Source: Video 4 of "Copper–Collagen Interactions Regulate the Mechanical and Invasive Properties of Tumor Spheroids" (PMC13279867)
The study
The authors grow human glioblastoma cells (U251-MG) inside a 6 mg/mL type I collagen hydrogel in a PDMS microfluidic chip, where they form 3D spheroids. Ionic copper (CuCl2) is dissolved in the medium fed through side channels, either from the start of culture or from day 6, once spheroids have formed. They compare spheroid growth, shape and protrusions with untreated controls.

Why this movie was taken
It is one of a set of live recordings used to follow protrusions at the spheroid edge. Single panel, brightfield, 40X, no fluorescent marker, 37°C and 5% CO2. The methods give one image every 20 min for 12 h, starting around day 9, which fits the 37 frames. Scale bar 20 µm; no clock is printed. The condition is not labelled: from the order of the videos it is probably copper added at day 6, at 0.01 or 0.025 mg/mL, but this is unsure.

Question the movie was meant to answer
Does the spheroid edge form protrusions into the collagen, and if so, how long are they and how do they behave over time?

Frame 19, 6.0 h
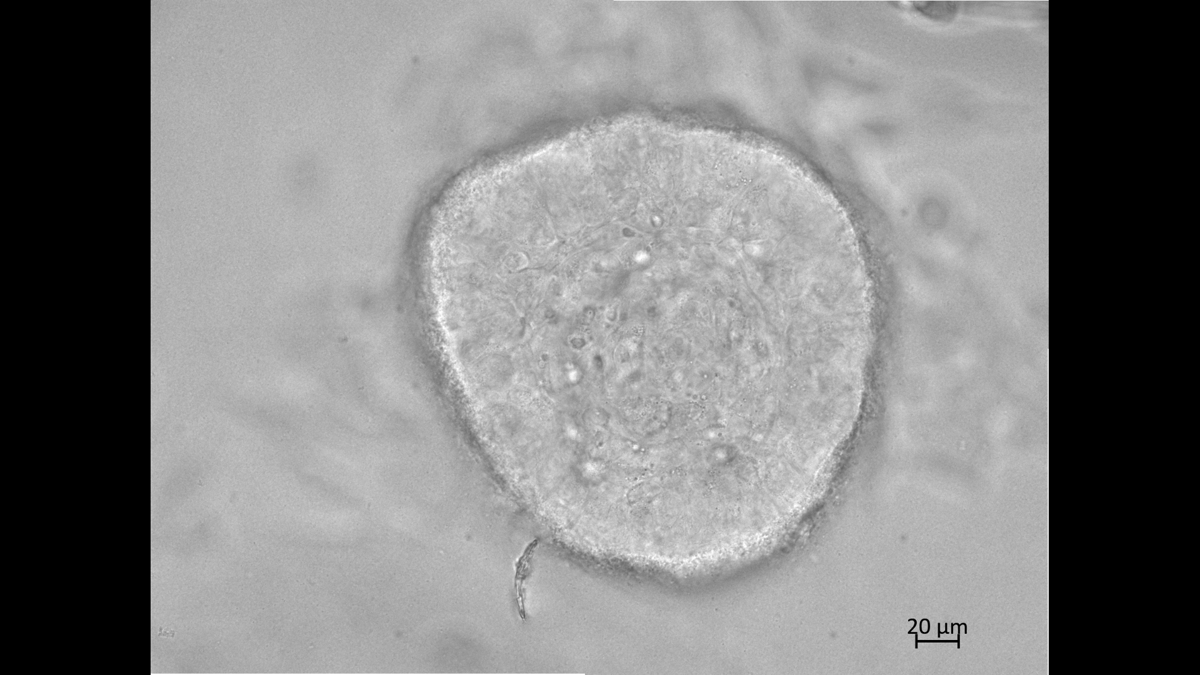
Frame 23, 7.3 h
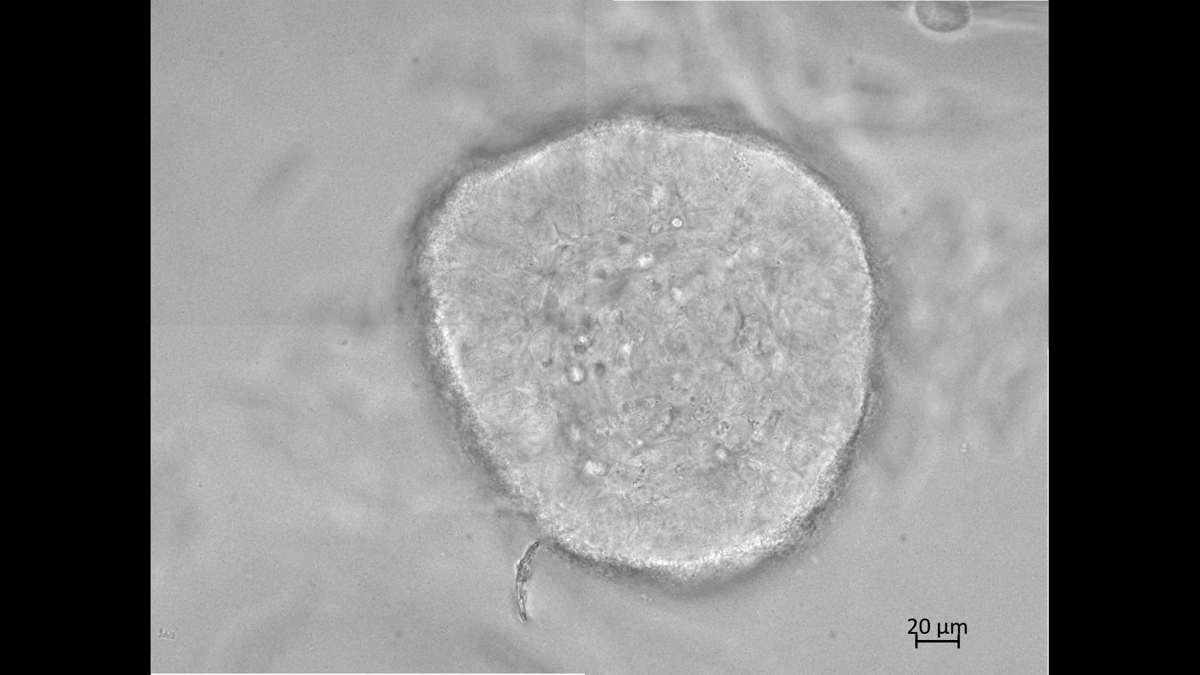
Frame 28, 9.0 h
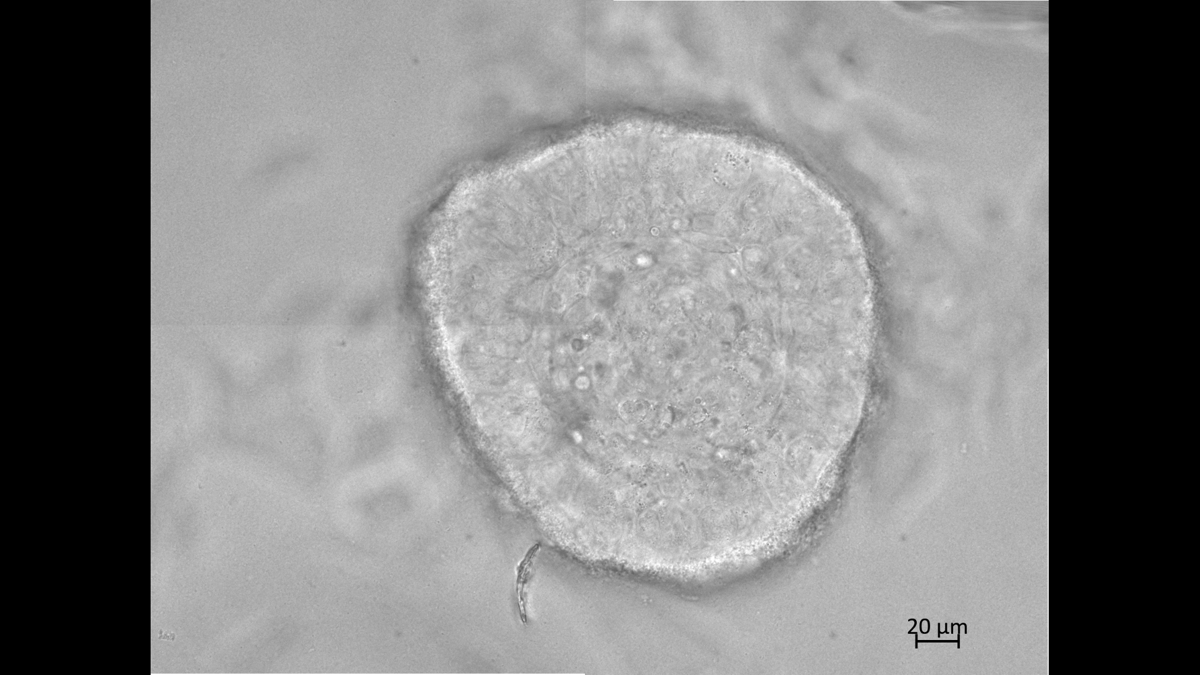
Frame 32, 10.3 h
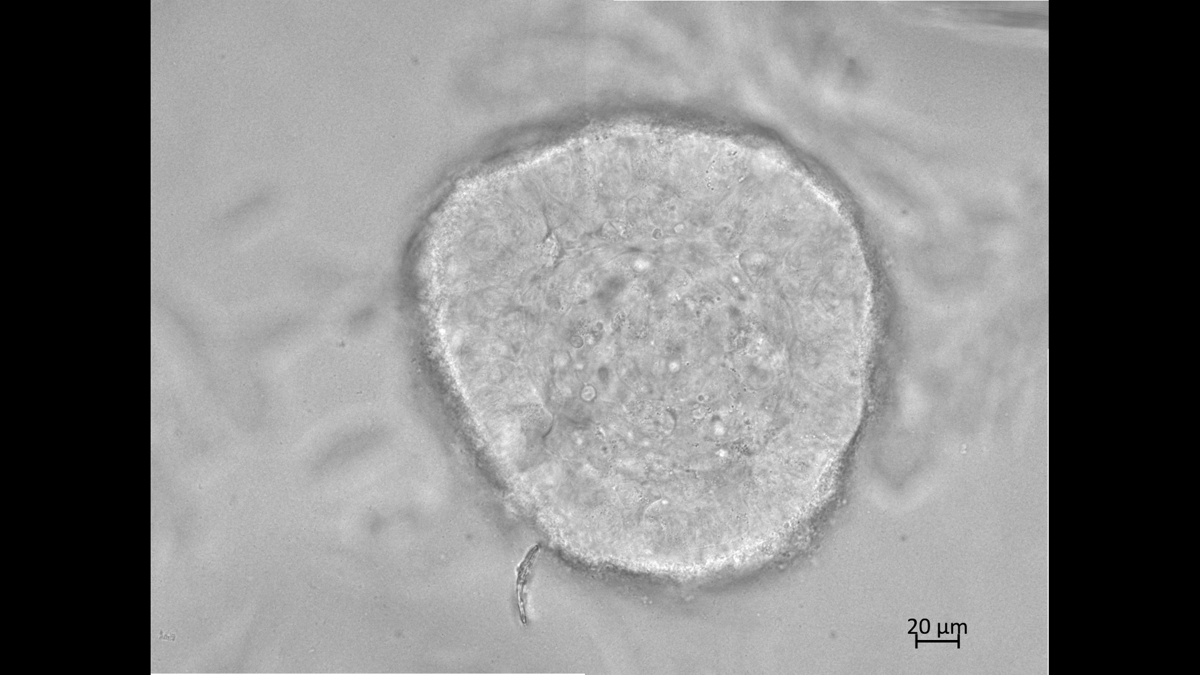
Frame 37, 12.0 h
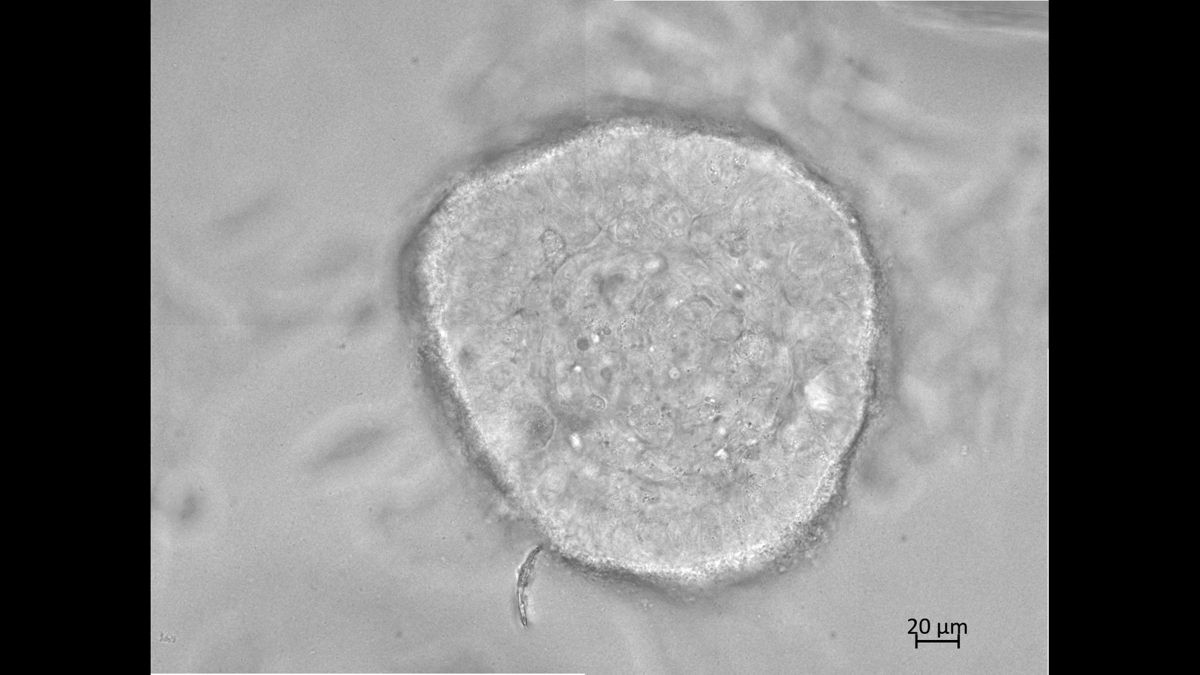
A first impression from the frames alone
A pale domain forms in the outer layer, gains a dark partner and a sharp crease, and seems to shift toward the margin. Seen: a diffuse pale patch roughly 20-25 µm across emerges at about 5.3-6.3 h and persists. By 8.7-9.3 h a dark patch lies on its inner side. From 10.0 h a sharp line separates the two, and by 12.0 h the line curves around the dark area like a cell border. A second, smaller pale patch sits beside it at 11.0-11.3 h. By eye, the pale patch is about 10-15 µm nearer the margin at 10.3-12.0 h than at 6.3 h. The earlier notes do not describe it. It lasts over 6 h while the spindle and a nearby bright body stay put, so it is not simple drift. Inference: an outer cell or small group may be swelling, rounding or sliding outward against its neighbours, or a fluid-filled cleft may be opening. This could be a slow event preceding exit at the edge. The paired pale and dark look could also be an out-of-focus object above or below bending the light.

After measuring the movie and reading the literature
Light-dark patch shifts outward in spheroid's rim
In one brightfield movie of a brain-tumour spheroid, a pale patch in the outer rim shifts about 20 µm toward the edge over 6 hours and gains a dark inner half, but the fine cell texture there stays put and the edge does not move, so it is probably a local change in how cells bend light and not a cell on its way out.

What this movie cannot decide comes first: without a z-stack or label, no test here can tell a cell from fluid, or a cell just above focus from a change of shape. Everything below concerns one domain in one spheroid.

A large glioblastoma spheroid with an almost smooth edge was filmed to look for protrusions. The first reader noticed a pale domain in the lower-left rim that later gains a dark inner half and a crease.

The domain is real. After registration on the static spindle, a pale band runs from about 31 µm inside the margin at frame 17 to 10 µm at frame 35, near 3.7 µm/h, while the margin stays within about 1 µm. Two details change. The largest part of the contrast arrives in one 20-min interval, frames 31-32: 9.6 grey levels locally against 2.5 elsewhere. And the crease is not new at 10 h; a line there can be followed from about frame 15.

Does a cell move outward? In the sharp plane, no. Texture left in place matches better than texture carried along with the patch in 15 of 17, 14 of 16 and 14 of 15 frame pairs at three lags, and in every pair ending by frame 31. When a moving texture is injected, the answer reverses. Late in the movie the pale and dark halves nearly cancel, as expected if a tilted or curved cell face redirects light. Against this, the early patch is a net gain of light, which pure redistribution does not explain. The boundary is two to three times steeper than those of distant blurred cells. Seams and a global focus step do not explain it, though slow focus change is present.

My reading, inferred, is a local rearrangement or shape change of one or two rim cells near the focal plane (about 55%). A cell sliding slightly out of focus, a cleft, swelling or division remain possible. No exit is seen.

A second, sharper event appears at the right rim between frames 34 and 35. Together these are 2 of 36 intervals above z 11.5, against 0 of 129 in the four other movies, where an implanted copy is usually detected. Those spheroids differ in condition, focus and size, so no link to copper follows.

The paper measures only protrusions in these movies. Cells inside other spheroids move at 6-9 µm/h, so the speed is ordinary. Interest is low.

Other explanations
Cell sliding outward just above or below focus, about 0.17. For: speed ordinary for spheroid cells. Against: in-focus texture stays, path jumps at 30-32. Not excluded: no z-stack.
Fluid-filled cleft or void, about 0.10. For: steps at 31-32 and 34-35, straight facets, internal voids reported in copper-treated spheroids. Against: local texture correlation across 31-32 (0.40-0.79) is within the control range (median 0.61); no two-sided gap seen.
Swelling, rounding or division, about 0.08. For: round pale body about 20 µm across at frames 20-28; early net gain of light; paired lumps at right rim, frame 35. Against: over 6 h at the left; no furrow or daughters resolved.
Distant blurred cell on the chip floor or in the gel, about 0.05. For: such cells move nearby at frames 28-31. Against: edges 2-3 times less steep.
Drift, slow focus change or stitching, about 0.05. For: spindle sharpness rises 18 to 26; seams at x 585, y 324. Against: registered; the domain at x 490-560 crosses no seam; the step is local; no dot-contrast step at 31-32.
Onset of cell exit: 0 exits seen; margin static.

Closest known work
Nearest opened: PMC10350096 (find words) tracks fluorescent cells inside breast spheroids in collagen over 16 h at about 0.10-0.15 µm/min (6-9 µm/h). Same: motion of cells inside spheroids in collagen. Differs: labelled cells, no copper, no glioblastoma, no brightfield pale/dark domain. Left as new: only this single unlabelled example and its step-like changes.
PMC7708487 (find words): peripheral cells more swollen than core cells; model and static volumes, no single-cell event.
PMC3274476 (find words): light-sheet movies of divisions in spheroids; needs a nuclear label.
PMC5438690 and PMC12442610: search abstracts only, not opened.
No paper on a brightfield pale/dark rim domain in five searches.

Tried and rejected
Stage drift: shift remains after spindle registration. In-plane sliding cell: texture does not follow, by two tests with injected-shift controls. Distant blurred cell: boundary too steep. Stitching seam: beside the domain. Global exposure or focus step at frame 32: rest of spheroid unchanged. Crease as a late event: traced to about frame 15. Margin bulging: none. Blind detector in other movies: implants recovered in 71-94% of intervals at z 9. Template tracking of the crease wandered along the line and was not used.

